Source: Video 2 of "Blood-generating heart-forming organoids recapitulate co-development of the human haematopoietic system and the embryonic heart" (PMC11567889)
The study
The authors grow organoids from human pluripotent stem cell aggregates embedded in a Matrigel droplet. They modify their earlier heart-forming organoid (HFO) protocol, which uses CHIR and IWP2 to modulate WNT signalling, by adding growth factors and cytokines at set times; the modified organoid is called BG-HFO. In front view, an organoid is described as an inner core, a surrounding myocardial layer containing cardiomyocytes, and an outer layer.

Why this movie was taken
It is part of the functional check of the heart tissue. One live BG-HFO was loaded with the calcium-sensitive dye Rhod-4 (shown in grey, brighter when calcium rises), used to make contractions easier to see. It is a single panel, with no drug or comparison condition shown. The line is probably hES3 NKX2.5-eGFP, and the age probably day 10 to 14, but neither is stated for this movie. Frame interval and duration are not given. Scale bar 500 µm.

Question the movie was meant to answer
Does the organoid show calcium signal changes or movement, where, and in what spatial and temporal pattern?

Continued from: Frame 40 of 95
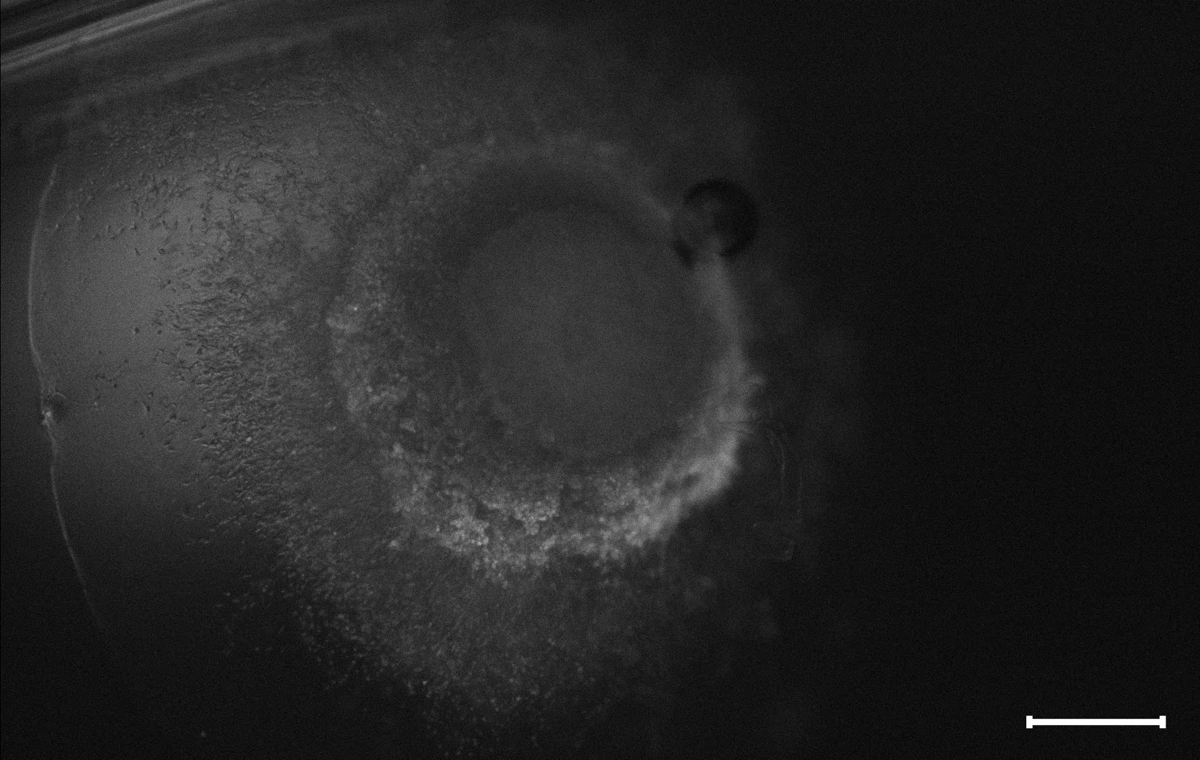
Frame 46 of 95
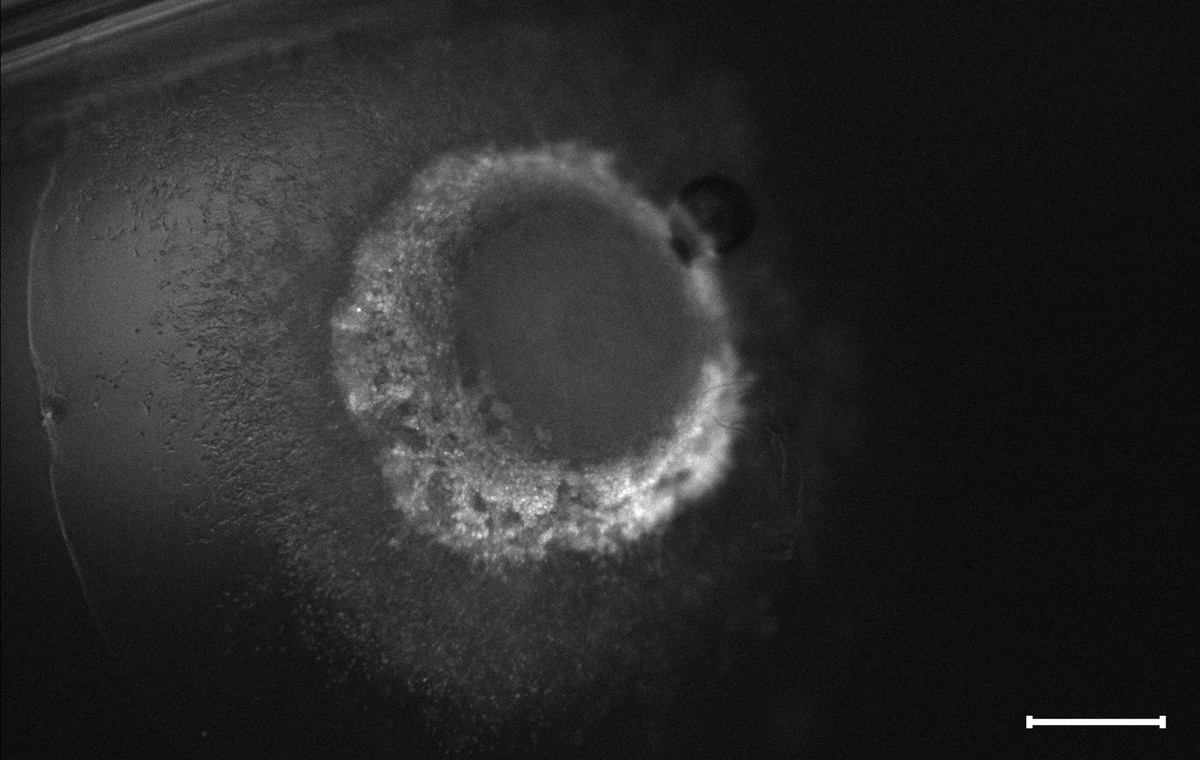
The myocardial ring clears its calcium into a long rest, then fires as a whole, about ten frames after its last beat, close to its earlier long pause. Rhod-4 falls by shrinking amounts until it almost levels off, even in the slow-clearing brightest arc, so that sector does reach a low resting level when given time.

The next rise starts abruptly: after nearly flat rest, Rhod-4 climbs modestly along much of the ring while the wall stays relaxed. One step later it surges and the wall pulls inward. This favours an early upstroke over a slow pre-beat calcium leak. The first rise is again proportionally largest along the inner margin of the side opposite the brightest arc, and smallest near the attached round body, which makes that inner margin the likeliest place for excitation to begin.

At this high calcium level, active myocardium forms a broad, granular band on one side of the core and narrows near the attached round body. Dark pockets among the firing clusters may be gaps or non-cardiomyocytes. The core brightens only faintly, in step.

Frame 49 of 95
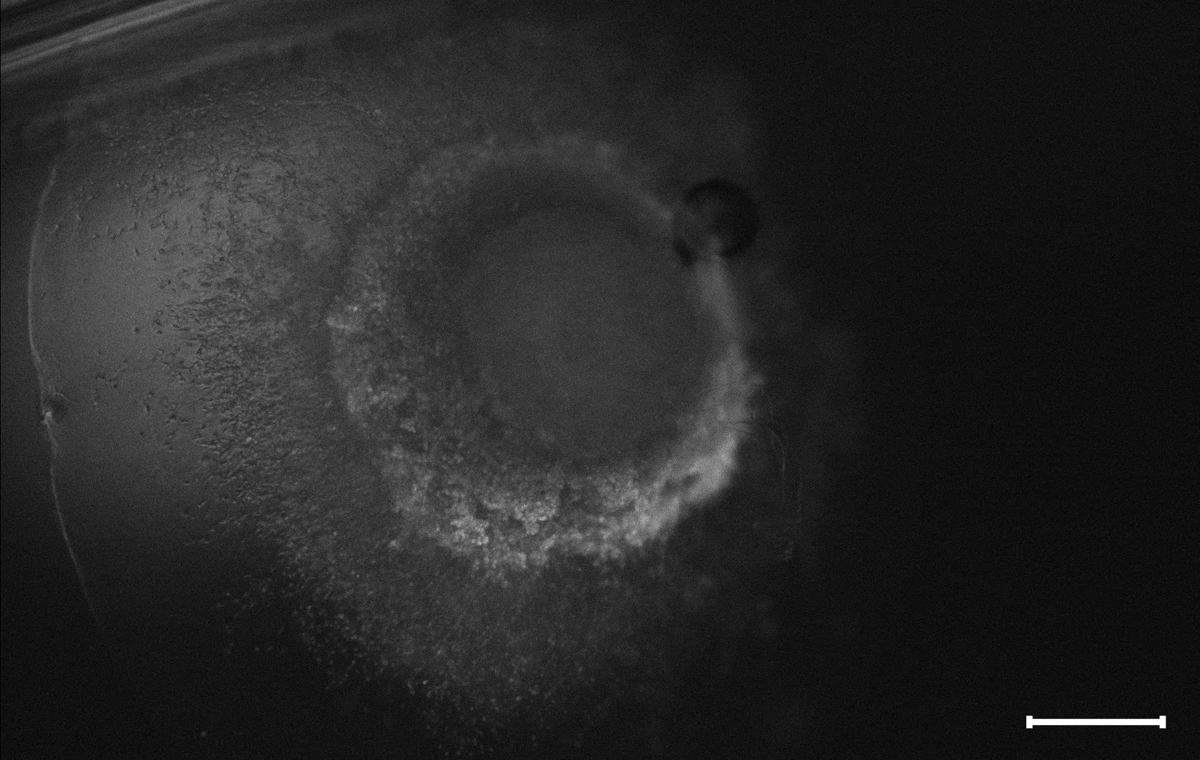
The myocardial ring ends this beat out of step around its circumference: one sector is still gaining calcium while the others have begun to clear it. In the first step Rhod-4 climbs slightly further in the brightest arc and its granular clusters, yet dims across the broad band on the opposite side of the core. Everything then falls sharply, and falls again more slowly.

The arc has now lagged after gaps of about nine, between seven and eight, and ten frames, so the delay depends little on the preceding rest. Fixed tissue thickness or dye load would scale the signal but not make neighbouring sectors move in opposite directions. A longer action potential, slower calcium removal or slightly later activation remains possible.

The wall beside the arc relaxes outward mainly in the second step, when its own calcium drops, suggesting local control of relaxation. The core brightens and dims only faintly.

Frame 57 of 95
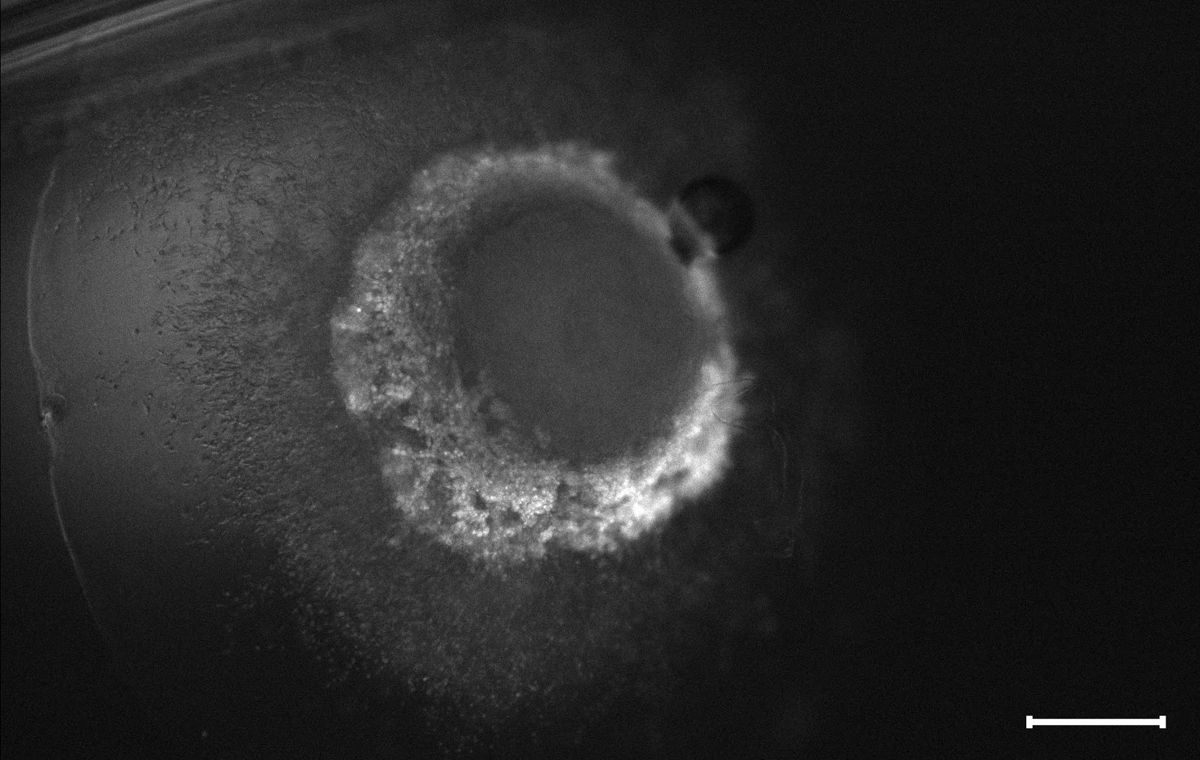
The myocardial ring takes another long rest and then fires as a whole, about ten frames after its last beat. The two latest gaps are both near ten frames, so the pacemaker may be settling, though two intervals are too few to be sure. Rhod-4 drifts down by ever smaller amounts and is nearly flat before the beat, with no gradual climb. In the last frame before the surge, a faint rise appears only along the inner margin of the broad band, on the side opposite the brightest arc, while that arc is still flat. Excitation therefore probably starts there and crosses the ring in a fraction of a frame.

Calcium again leads force: Rhod-4 is already about three quarters up beside the brightest arc when the wall has made only about half of its inward movement, and the wall draws in fully one step later. Meanwhile that arc gains calcium more than the broad band, repeating its late peak.

Small clumps along the inner margin also brighten, so excitable cells, probably cardiomyocytes, reach slightly into the core's edge. The core's interior brightens only faintly and is probably deformed passively.

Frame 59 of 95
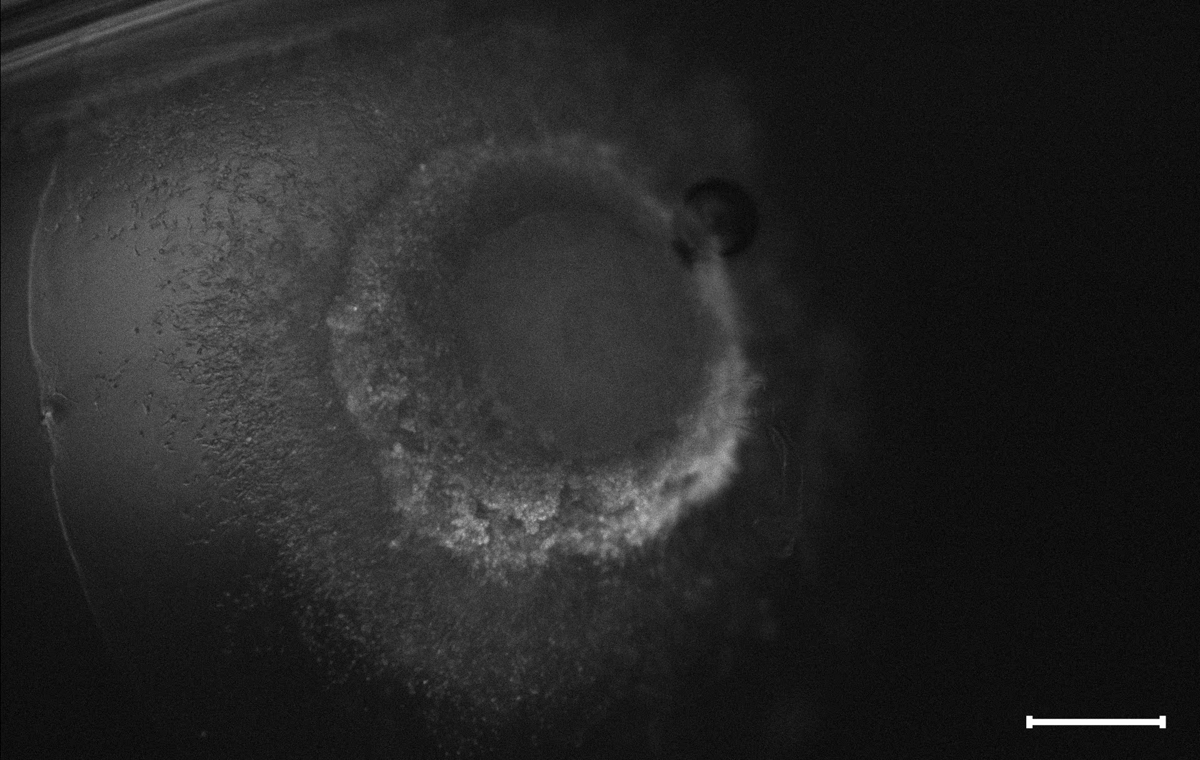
The myocardial ring clears calcium from this beat in the same regional order, and contraction fades along with it. In the first step Rhod-4 loses about half of its rise across the broad band opposite the brightest arc and along the arc beyond the attached round body. The brightest arc loses only about a third, and its wall gives back a similar share of its inward shift. In the second step that wall is nearly at rest, letting the core re-expand, although about a third of the local calcium signal remains. Tension probably depends steeply on calcium, as cardiac muscle models assume (PMC7099078), so cross-bridges let go before calcium reaches its floor.

The clumps along the core's edge also fade in the first step, together with tissue movement. Shifting through focus could contribute to that fall, but they had started to brighten at this beat's onset before the wall moved. A real calcium transient is therefore likely there, though they need not be cardiomyocytes.

The inner part of the opposite band sinks darker than the core itself, so much of its signal at the peak was probably released calcium, not static dye. The core's own glow falls slightly in step, probably as stray light from the ring fades.

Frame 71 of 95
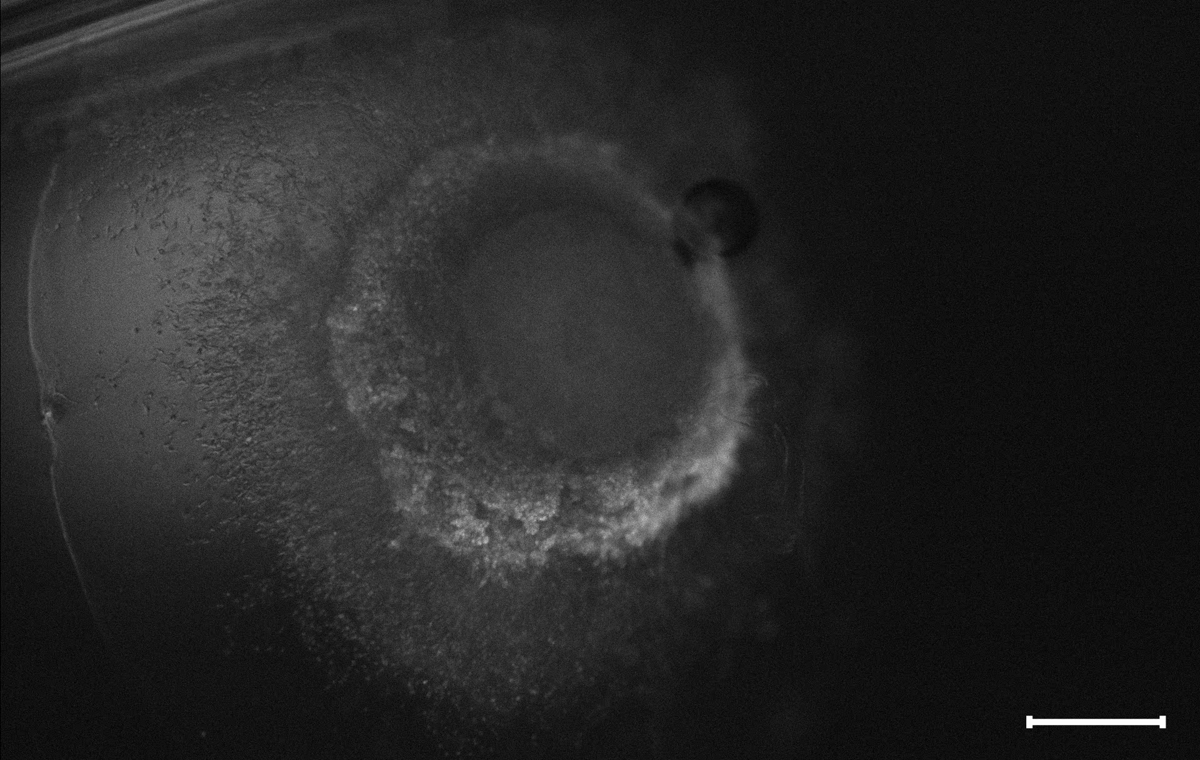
The myocardial ring takes its longest rest so far and then beats as a whole, about twelve frames after its last beat. Recent gaps have lengthened from between seven and eight frames to ten and now twelve, so the pacemaker may be slowing, though random variation remains possible.

Rhod-4 sinks until the ring barely stands out from the outer layer, then stays nearly flat. Just before the surge it rises slightly along the inner margin of the broad band and hardly at all near the attached round body, again marking that margin as the likely starting site. One spot at the outer edge of the band, probably a single cell, brightens over several frames while its neighbours fade, then dims too. The tissue is at rest meanwhile, so movement through focus is a poor explanation, and the same spot had brightened during earlier rests (around frames 7 and 34). It may be poorly coupled or not a cardiomyocyte.

At the next beat, the whole ring lights and contracts around the core despite the long rest, so coupling is preserved. It is already clearing calcium and relaxing, with the brightest arc again retaining most signal.

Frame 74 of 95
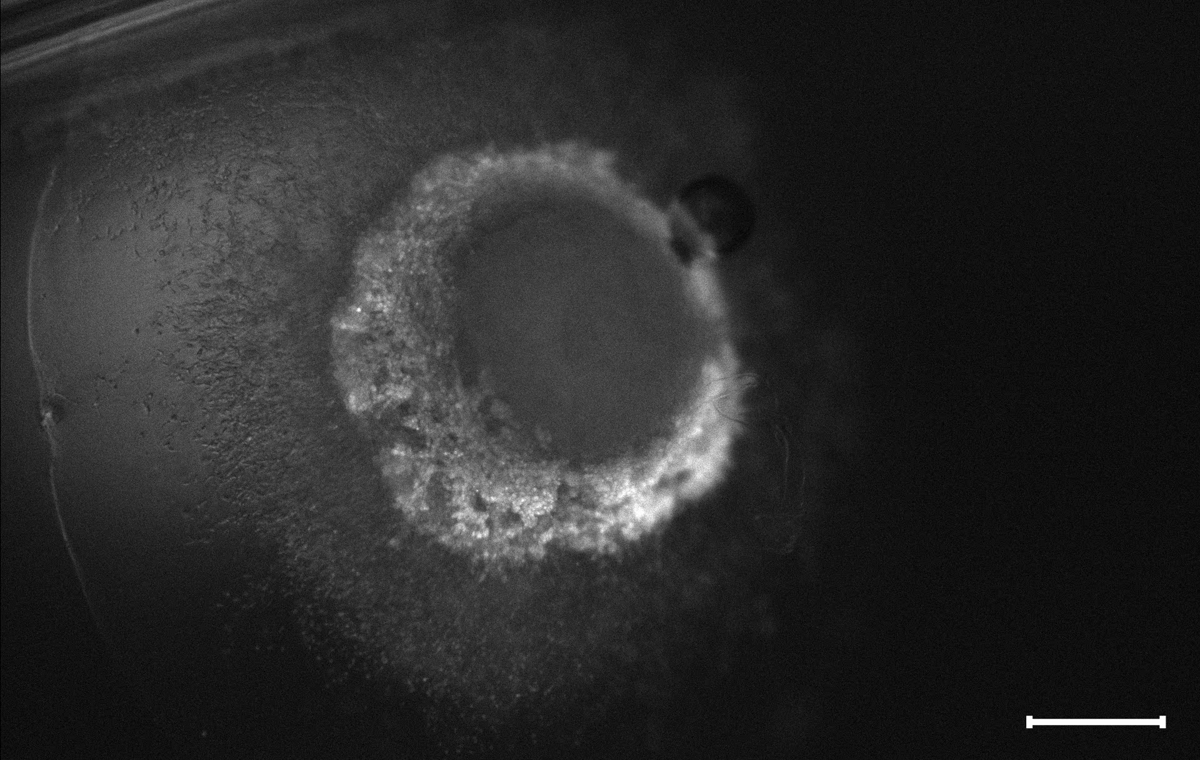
The myocardial ring fires again after a short rest, between five and six frames after its last beat, so the pacemaker is not simply slowing. The rhythm is irregular, with short and long gaps, probably because spontaneous depolarisation varies or some impulses fail to reach the ring.

The ring clears calcium for one more step and then lights modestly while still relaxed; one step later Rhod-4 surges around it and the wall pulls inward, carrying the attached body along. The first rise is proportionally strongest across the broad band opposite the brightest arc, whose own gain is smaller. The previous beat also began from full rest on that side, so the brightest arc is probably activated slightly later, although here its still-falling calcium could also mask an early rise.

A short stretch of wall between the attached body and the brightest arc brightens only weakly while both neighbours fire. It may hold few cardiomyocytes or lie out of focus; excitation could cross it or arrive around the other side. The core brightens only faintly, in step.

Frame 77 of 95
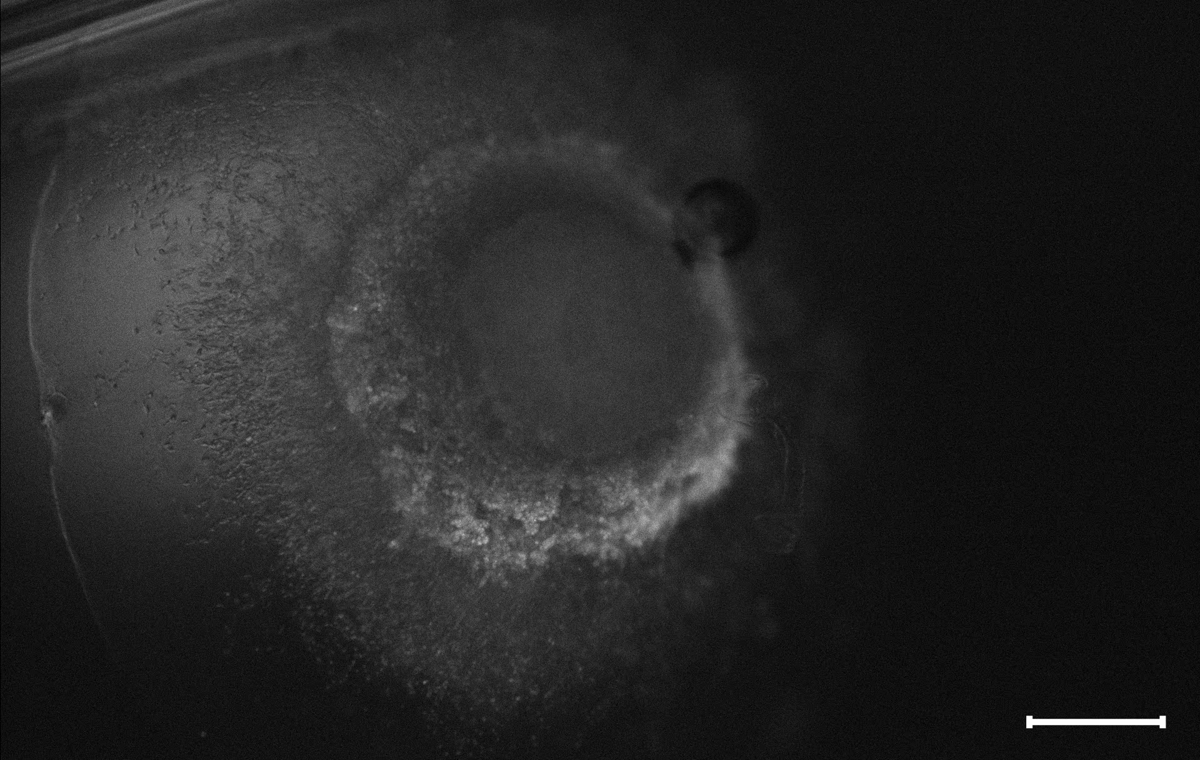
The myocardial ring recovers from this early beat with the same regional order as before, so even a short rest does not bring its sectors into step. Rhod-4 edges higher in the brightest arc and its granular clusters while the opposite band and the arc beyond the attached body already dim; the whole ring then falls sharply and keeps fading. Having followed gaps from about five to twelve frames, the lag looks built into the tissue. Slightly later activation accounts for part of it, but longer action potentials or slower calcium removal probably for most.

The attached body sits near a boundary: wall on its far side fades early, while wall toward the brightest arc stays lit longer. The dim stretch there becomes harder to distinguish as its neighbours fade and the wall shifts, so it probably contains tissue rather than a true gap.

The wall beside the brightest arc tightens fully as that arc peaks, then moves outward mostly in the same step as its sharp calcium fall, and is nearly at rest one step later while some signal remains. The core's faint glow follows the ring.

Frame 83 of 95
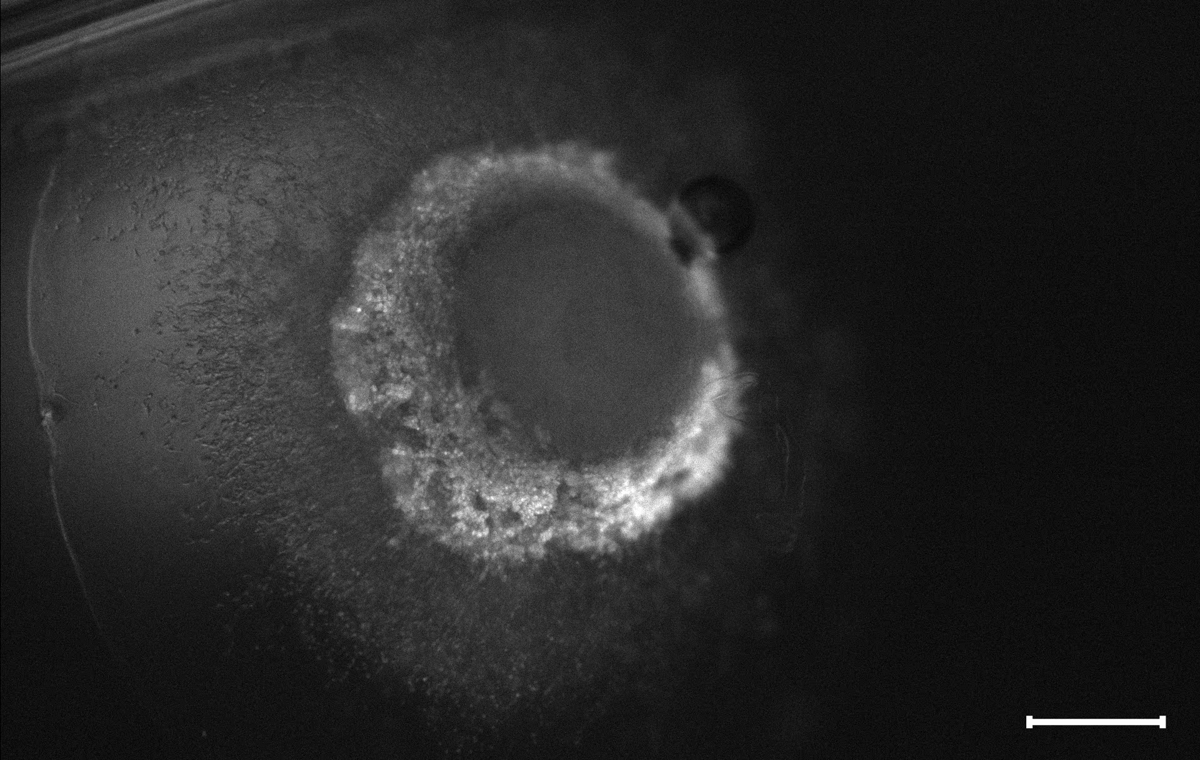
The myocardial ring finishes clearing calcium, rests briefly, then fires as a whole about nine frames after its last beat, so a long gap has again followed a short one. Rhod-4 falls by shrinking amounts and is almost flat for one step before the beat, suggesting that removal by SERCA and sodium-calcium exchange has nearly balanced calcium entry and leak.

From this low level, the brightest arc lights in the same step as the opposite band, but reaches a little over half of its rise when the band has reached about two thirds. With no leftover calcium to mask its onset, that points to activation later by a small fraction of a frame. Such a short delay cannot explain its much longer recovery lag; longer action potentials or slower removal fit better.

One step later, Rhod-4 climbs further and the wall, about a third of the way in at the surge, pulls fully inward, so calcium again leads force. The short dim stretch near the attached body reappears between firing neighbours, so it is probably a fixed local feature that cycles only weakly. The core brightens only faintly, in step.

